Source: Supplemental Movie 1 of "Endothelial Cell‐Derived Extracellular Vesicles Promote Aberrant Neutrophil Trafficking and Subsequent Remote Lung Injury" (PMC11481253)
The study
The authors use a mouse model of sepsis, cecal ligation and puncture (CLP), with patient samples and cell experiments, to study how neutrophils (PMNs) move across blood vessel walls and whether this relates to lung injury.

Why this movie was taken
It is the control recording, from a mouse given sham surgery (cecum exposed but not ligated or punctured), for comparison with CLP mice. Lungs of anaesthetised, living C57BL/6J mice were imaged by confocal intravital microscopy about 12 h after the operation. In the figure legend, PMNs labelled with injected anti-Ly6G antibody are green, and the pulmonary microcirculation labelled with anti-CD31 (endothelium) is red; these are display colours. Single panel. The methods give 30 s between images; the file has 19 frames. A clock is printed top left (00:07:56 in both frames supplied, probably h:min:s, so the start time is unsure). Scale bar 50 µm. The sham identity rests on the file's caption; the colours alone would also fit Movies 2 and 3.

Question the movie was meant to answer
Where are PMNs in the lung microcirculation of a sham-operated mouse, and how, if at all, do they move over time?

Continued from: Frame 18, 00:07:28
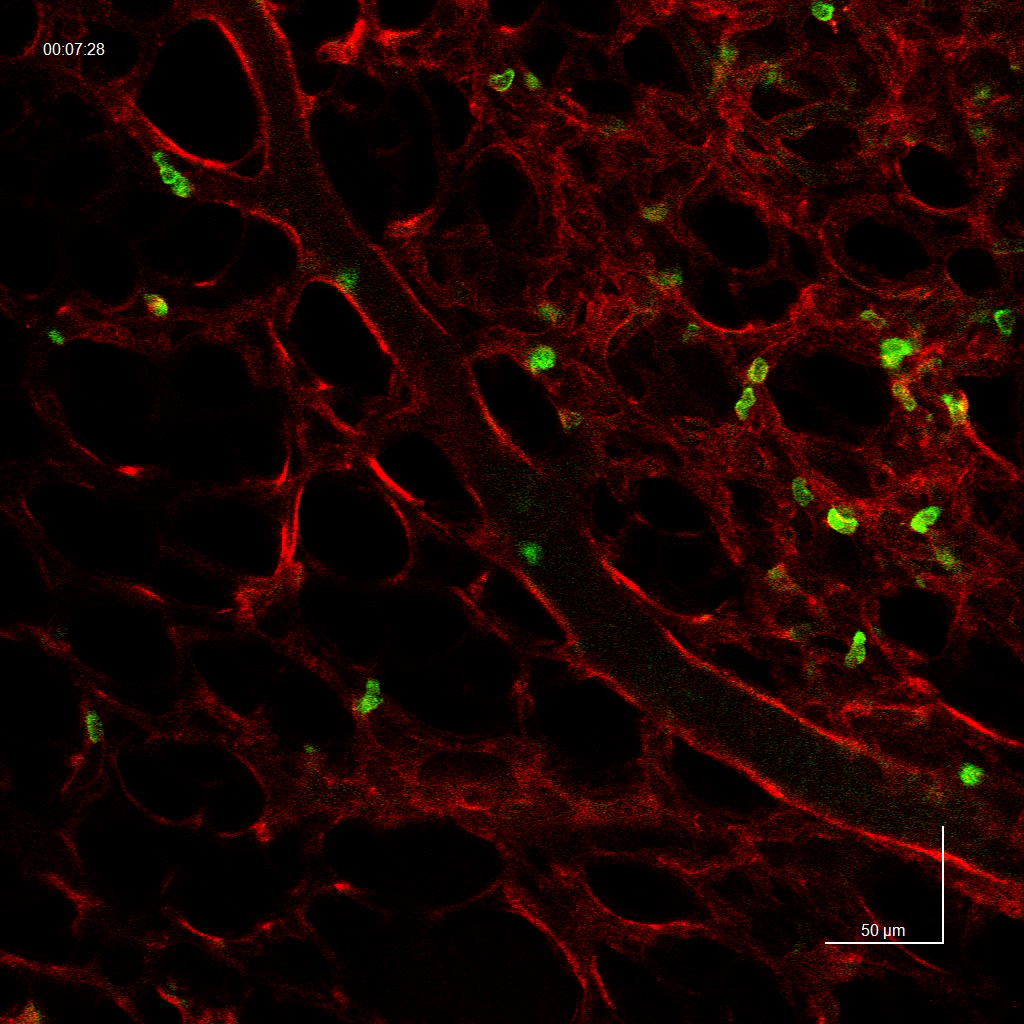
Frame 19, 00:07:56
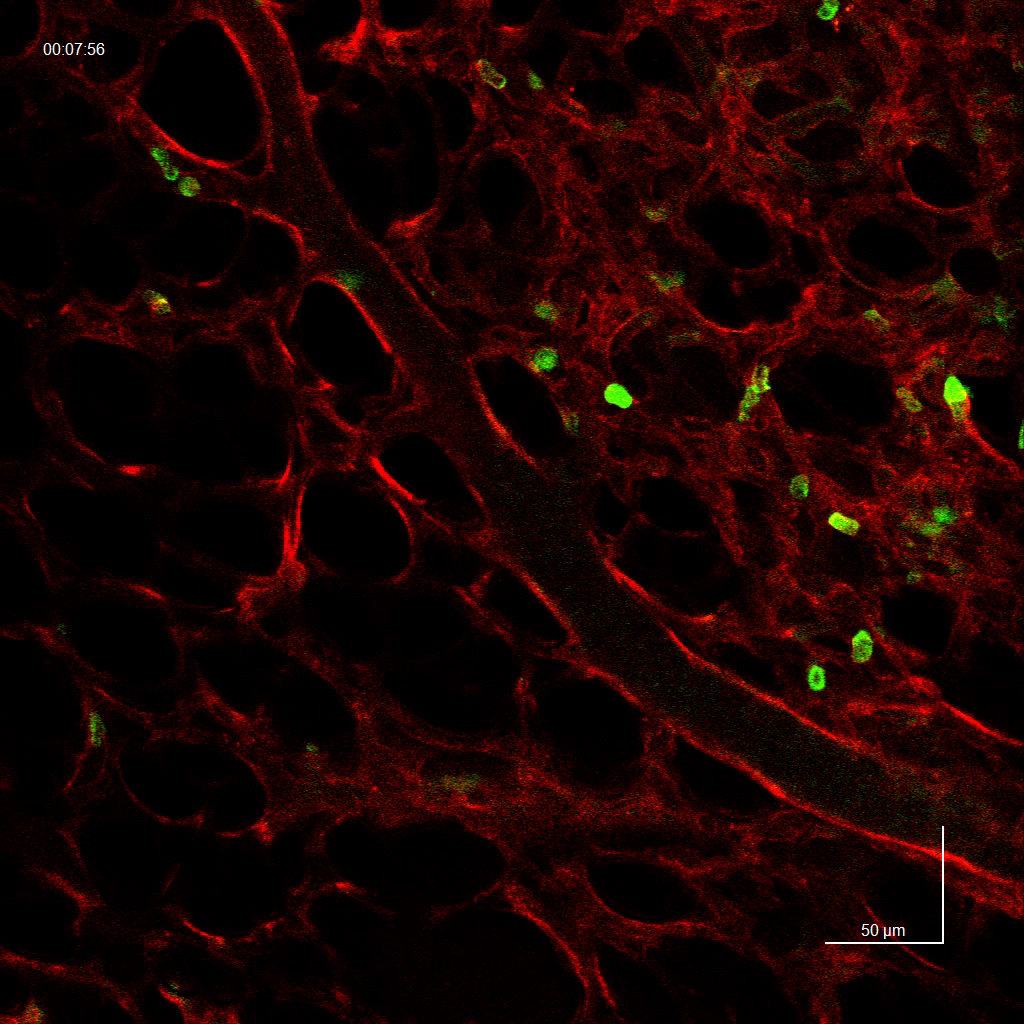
The sham lung ends the recording with PMNs still lodging, leaving and reshaping in capillaries. With alveoli moving only about 1 µm, the two cells that had apparently squeezed forward now hold: the crescent becomes a blunt rod, and the narrow one widens. That supports advance in steps, with pauses where each capillary fits tightly. A bright PMN lodges near the large vessel at the site that held one PMN at 00:05:36 and two at 00:07:00, its third filling after being seen empty between; a local narrowing or sticky endothelium could make this a preferred stop. Another PMN appears beside the widened cell, and a third joins a dimmer cell beside an airspace. A large bright septal PMN and the lone cell across the vessel are gone.

The touching pair overlaps again, so the separation was temporary, probably because both share one septum. In the side branch, the lobed chain splits off a round cell, supporting two or more PMNs in contact. Both bright lumen cells have gone, while a blurred PMN stays at the large vessel's wall.

The PMN beside the neighbouring alveolus, now very dim, sits where one of the original pair sat at 00:00:00, so it has probably held for nearly eight minutes. Retention and rapid turnover coexist; crossing remains undemonstrated.

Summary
The sham lung holds a mixed, exchanging pool of PMNs. CD31-positive capillary nets surround the unlabelled airspaces, and capillaries under 5 µm wide are known to force PMNs to deform [PMC12126238].

By 00:01:24 some PMNs hold their sites while others clear within 28-56 s. Around 00:02:48 the septal plane changes, so turnover there is unreliable across that step. From 00:03:16 the tissue stays nearly in register: PMNs lodge, bend and leave. One PMN beside the alveolus next to the large vessel remains, dimming, from 00:00:00 to 00:07:56. A three-cell queue forms and disperses before 00:06:04. Two touching PMNs, present from 00:05:08, separate and overlap again by the end. One septal site fills at 00:05:36, 00:07:00 and 00:07:56, empty between. Late on, two septal PMNs apparently advance 12-14 µm, then pause, suggesting stepwise squeezing.

In the large vessel, most rounded PMNs change between images. A few stay at its wall or openings for about one to two minutes, one leaves a speck on the wall for over three minutes, and one faint cell may crawl about 38 µm in 140 s. Trapping by narrow capillaries with flow-driven release explains most of the septal behaviour, but adhesion was not measured.

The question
In this sham lung, most PMNs occupy the capillary-rich septa, singly or in small groups, with few in the large vessel. They combine stops of seconds to nearly eight minutes with release and, probably, short advances. The movie answers the question partly. Location is clear in all frames; retention and turnover are best shown within 00:00:00-00:02:20 and 00:03:16-00:07:56, where the alveoli match. Images 28 s apart cannot give flow speeds, and many cell identities remain inferred. One optical section cannot prove that every PMN is intravascular or rule out crossing; I saw no demonstrated transmigration. In the CLP recording (Movie 2), at the same scale and one brightness cut-off, Ly6G signal covers about 14% of the image against under 2% here, so PMNs look far sparser after sham surgery; this is one recording each, and display gain may differ.

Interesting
1. Retained PMNs dim, whereas some new arrivals are bright: the cell beside the vessel's neighbouring alveolus loses over 90% of its signal between 00:00:00 and 00:07:56, while the average brightness of PMNs in view changes much less and CD31 falls by about a sixth. Bleaching could therefore mark residence time; focus drift or Ly6G internalisation could also contribute. Moderate confidence. Test with varied laser exposure, z-stacks and a second PMN label.

2. Some capillary sites hold PMNs repeatedly. A site near the large vessel is filled at three separate times from 00:05:36, a septal junction empties at 00:04:40 and holds two PMNs 28 s later, and a similar stretched outline reoccupies one segment at 00:04:12. Local narrowing or adhesive endothelium could explain this, as could a cell re-entering focus. Moderate confidence that the sites recur, low for the cause. Test with faster volumetric imaging, capillary diameter maps and integrin or selectin blockade.

3. Several PMNs are round in the large vessel but often rod-like or bent in septa, and small queues clear. This suggests reversible deformation rather than lasting PMN-PMN adhesion; elsewhere, PMNs were mostly spherical in larger human lung vessels and deformed in capillaries [PMC12126238]. Moderate confidence for deformation, low for its mechanism. Test by tracking single cells through capillaries while measuring flow, and by altering PMN stiffness through actin.

